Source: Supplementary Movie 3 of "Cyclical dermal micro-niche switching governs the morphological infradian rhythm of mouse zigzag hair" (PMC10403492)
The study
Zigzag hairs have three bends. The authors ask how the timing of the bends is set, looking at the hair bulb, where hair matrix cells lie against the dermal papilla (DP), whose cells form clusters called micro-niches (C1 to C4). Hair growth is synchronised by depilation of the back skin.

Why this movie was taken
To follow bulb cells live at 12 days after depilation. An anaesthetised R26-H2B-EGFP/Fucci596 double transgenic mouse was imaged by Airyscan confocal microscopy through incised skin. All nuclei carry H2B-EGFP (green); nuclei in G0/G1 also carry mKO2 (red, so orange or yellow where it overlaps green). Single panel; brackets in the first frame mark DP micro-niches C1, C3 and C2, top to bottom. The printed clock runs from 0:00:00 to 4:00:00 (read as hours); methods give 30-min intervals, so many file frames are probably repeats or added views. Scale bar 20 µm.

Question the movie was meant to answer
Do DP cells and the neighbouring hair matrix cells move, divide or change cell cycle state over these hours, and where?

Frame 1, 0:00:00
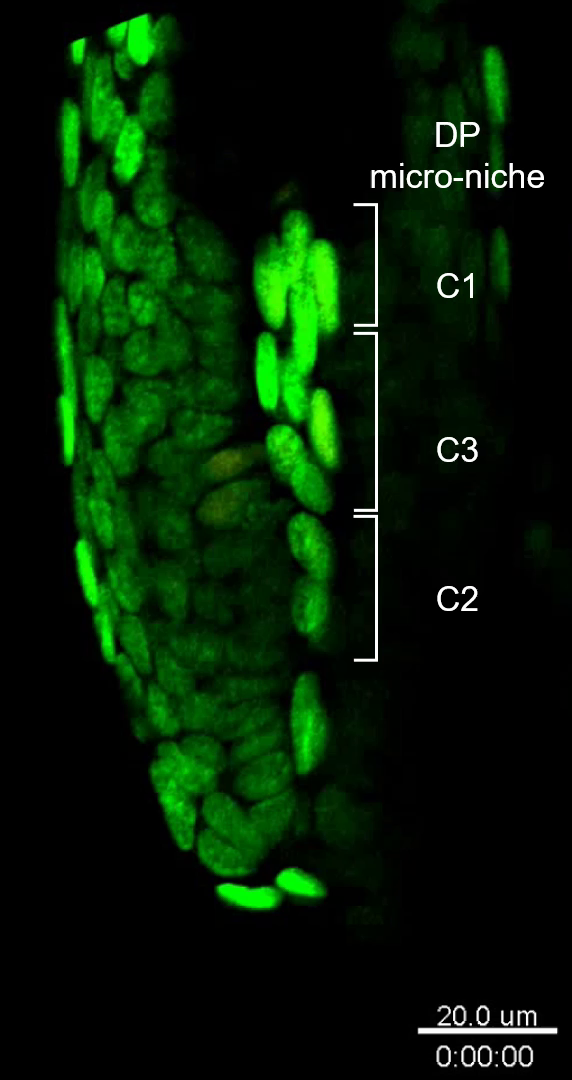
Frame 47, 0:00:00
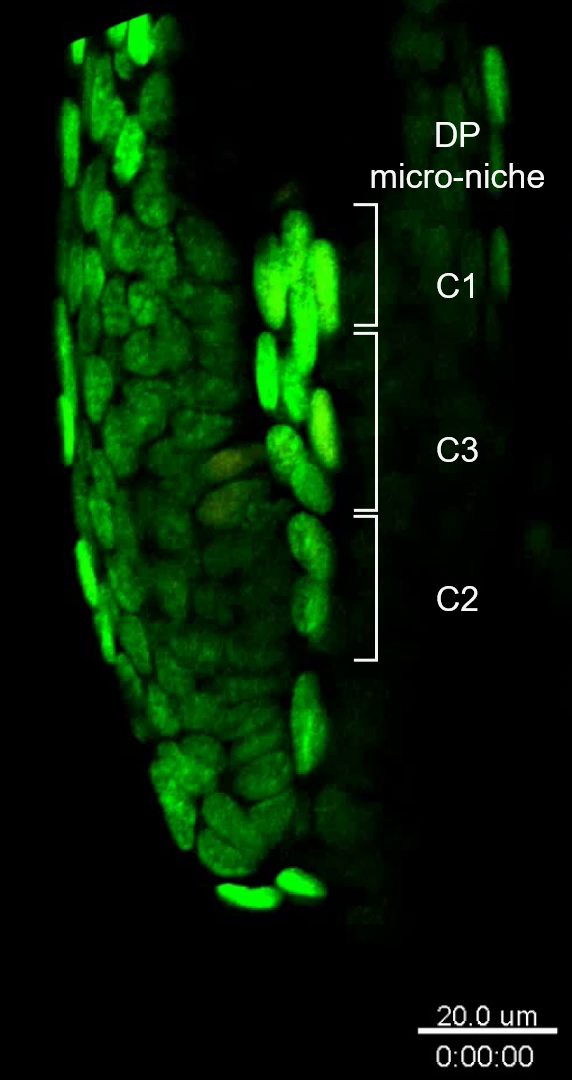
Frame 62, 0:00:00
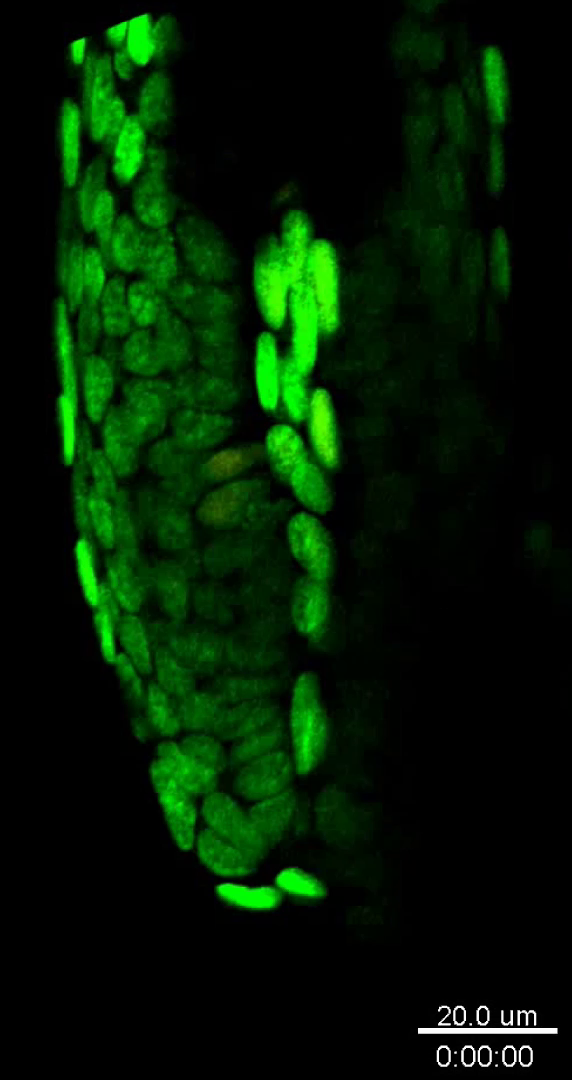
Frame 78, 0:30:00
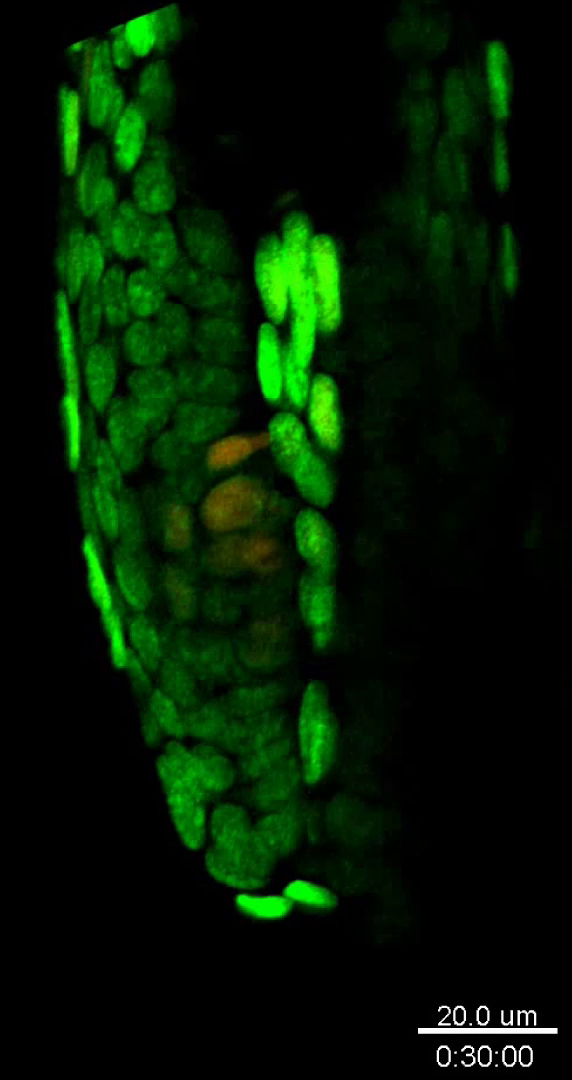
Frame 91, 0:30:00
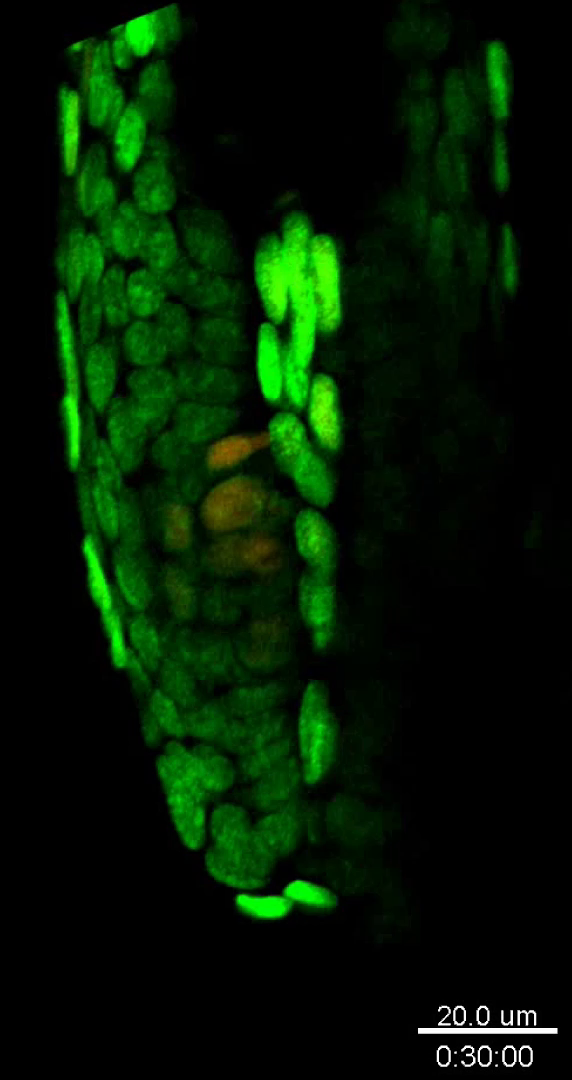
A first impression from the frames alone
The lower C3 pair joins the upper DP cluster and separates from C2. Seen: at 0:00 the two lower C3 nuclei lie obliquely end to end, bridging upper C3 to C2. From 2:30 they sit more side by side, pack against upper C3, and by 3:00 to 4:00 a dark gap of about 3 µm separates them from C2. The linear order holds, but the neighbours change: one nearly continuous column becomes an upper C1+C3 cluster and a separate C2. Inference: micro-niches may regroup by gaining or losing contacts without cells exchanging position, which would change which matrix cells each niche faces. Nearby outer matrix also moves up, and outlines change, so tissue strain or a tilted section could produce the same picture.

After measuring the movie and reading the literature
Hair papilla column splits while its top compacts
In one live-imaged mouse hair bulb, viewed in one image plane over four hours, two signalling-cell nuclei swing up against the group above them and a 4–5 µm gap opens below; whether the cells really lose contact, and why, is untested.

The dermal papilla (DP) is a thin column of mesenchymal cells whose clusters are thought to instruct neighbouring matrix cells. The paper argues that before each bend cluster C3 moves down, so that the G1 matrix cluster faces C3 as well as C2. This is its only 12-day movie.

First, what cannot be tested: only nuclei are labelled, only one plane is shown, and there is one bulb. Whether DP cells lose contact in 3D, and whether the change is physiological, remains open.

What is seen is solid within that limit. The file holds nine images. The two lower C3 nuclei begin as an oblique chain 1.2–1.6 µm above C2. By 2.5 h they have turned from about 55° to 20°, and by 3 h they lie side by side against upper C3, with 4–5 µm of dark space above C2. Two edge measures and three thresholds agree. The gap then stops growing, and one measure falls back slightly.

The lower pair nucleus rises about 9 µm and the top C2 nucleus about 6 µm; these tracks survive a forward-backward test, while the C1 tip track does not and is dropped. Inner matrix beside the gap shortens, rising 2.1 µm above it and 5.3 µm at its level. So the gap is not uniform stretch. Yet outer matrix a little lower stretches strongly, and the viewed section drifts: tip nuclei vanish and right matrix appears. Both count against a purely active rearrangement.

The inferred change of matrix partners is weaker. A labelled matrix nucleus starts level with the lower C3 nucleus and ends 4–8 µm below it, depending on the measure. But in the one cell whose process can be followed, the process still appears to reach the same DP nucleus 3 h later. Nuclear level is not contact.

The paper reports the packing half, as multilayering by movement rather than division. It does not report the gap; its fixed plots show C3 abutting C2, and its model moves C3 down. In this one bulb the lower pair moves up relative to the labelled matrix. This does not refute the model, whose discussion allows an upward phase, but the movie does not display the downward switch. Movie 4, at a later stage, shows no such gap. Searches found no live precedent, but the original micro-niche paper could not be opened.

Judgement: genuine in-plane rearrangement with strain and drift contributing (0.6); physiological regrouping unproven (0.2). The authors' z-stacks would decide, by asking whether any DP nucleus bridges the gap.

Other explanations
1. Section shift or tilt alone (0.2). For: tip nuclei vanish, right matrix appears, upper DP nuclei exchange. Against: four nuclei followed 9 of 9 times and the gap opens over several steps. Deciding test (z-stack) not available.
2. Passive strain or swelling of the incised, imaged bulb (0.2 alone, likely contributor). For: outer matrix stretches; DP from B to the lowest nucleus and inner matrix lengthen by a similar 14–15%; stiff nuclei would concentrate stretch in spaces; red rises broadly, mean 3 to 88 in left matrix and 1 to 10 in sheath; rounded bodies by 4 h (overview). Against: adjacent inner matrix shortens at gap level; stretch alone need not rotate the pair.
3. Threshold, saturation or encoder artefact (<0.03). Gap-region saturation at most 1.5%, zero at 1–2 h while opening; stable over thresholds and held frames.
4. Changed matrix partners (0.15). For: o2 goes from level with B at 0.5 h to about 8 µm below it at 4 h; the call-18/40 tracker gives only about 4 µm. Against: in the one matrix cell followed (o1), a thin orange process appears to meet A at 0.5 h and again at 3–3.5 h (by eye; o1 not identified at 4 h).

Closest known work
PMC10403492 (opened; the only paper opened, and the nearest): same bulb; reports multilayering by cell movement and infers downward C3 switching from fixed bulbs. Left as new: the C3–C2 gap and the upward slip of the lower C3 pair, in one bulb.
Not opened, search openings only: PMC6107334 (dermal condensate forms by directed migration, 4D microscopy; embryonic) and PMC10006094 (matrix maintains the DP niche at anagen–catagen).
Reference 9 of the source (2017 micro-niche paper) was not retrieved; known only from the source's description. Ten searches (nine listed) found no live report of DP clusters separating in anagen; this search covers open titles and abstracts only.

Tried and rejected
- C1-tip displacement: dropped, track fails forward-backward (5 µm error, weak match 0.46–0.59). The earlier 'whole upper column shortens' is narrowed to rotation and packing of the lower C3 pair.
- C2 mask centroids after 2.5 h: leak into bright matrix.
- Uniform stretch as full explanation: inner matrix shortens at gap level, but outer matrix does stretch, so strain stays a contributor.
- Threshold or bleaching artefact.
- Movie 4 as strict negative control: other stage, saturated. Its trough measure does find the visible basal gap there.
- mKO2 row range as cluster extent: red rises widely.
- A first run of the tracker check printed nothing; repeated faster.

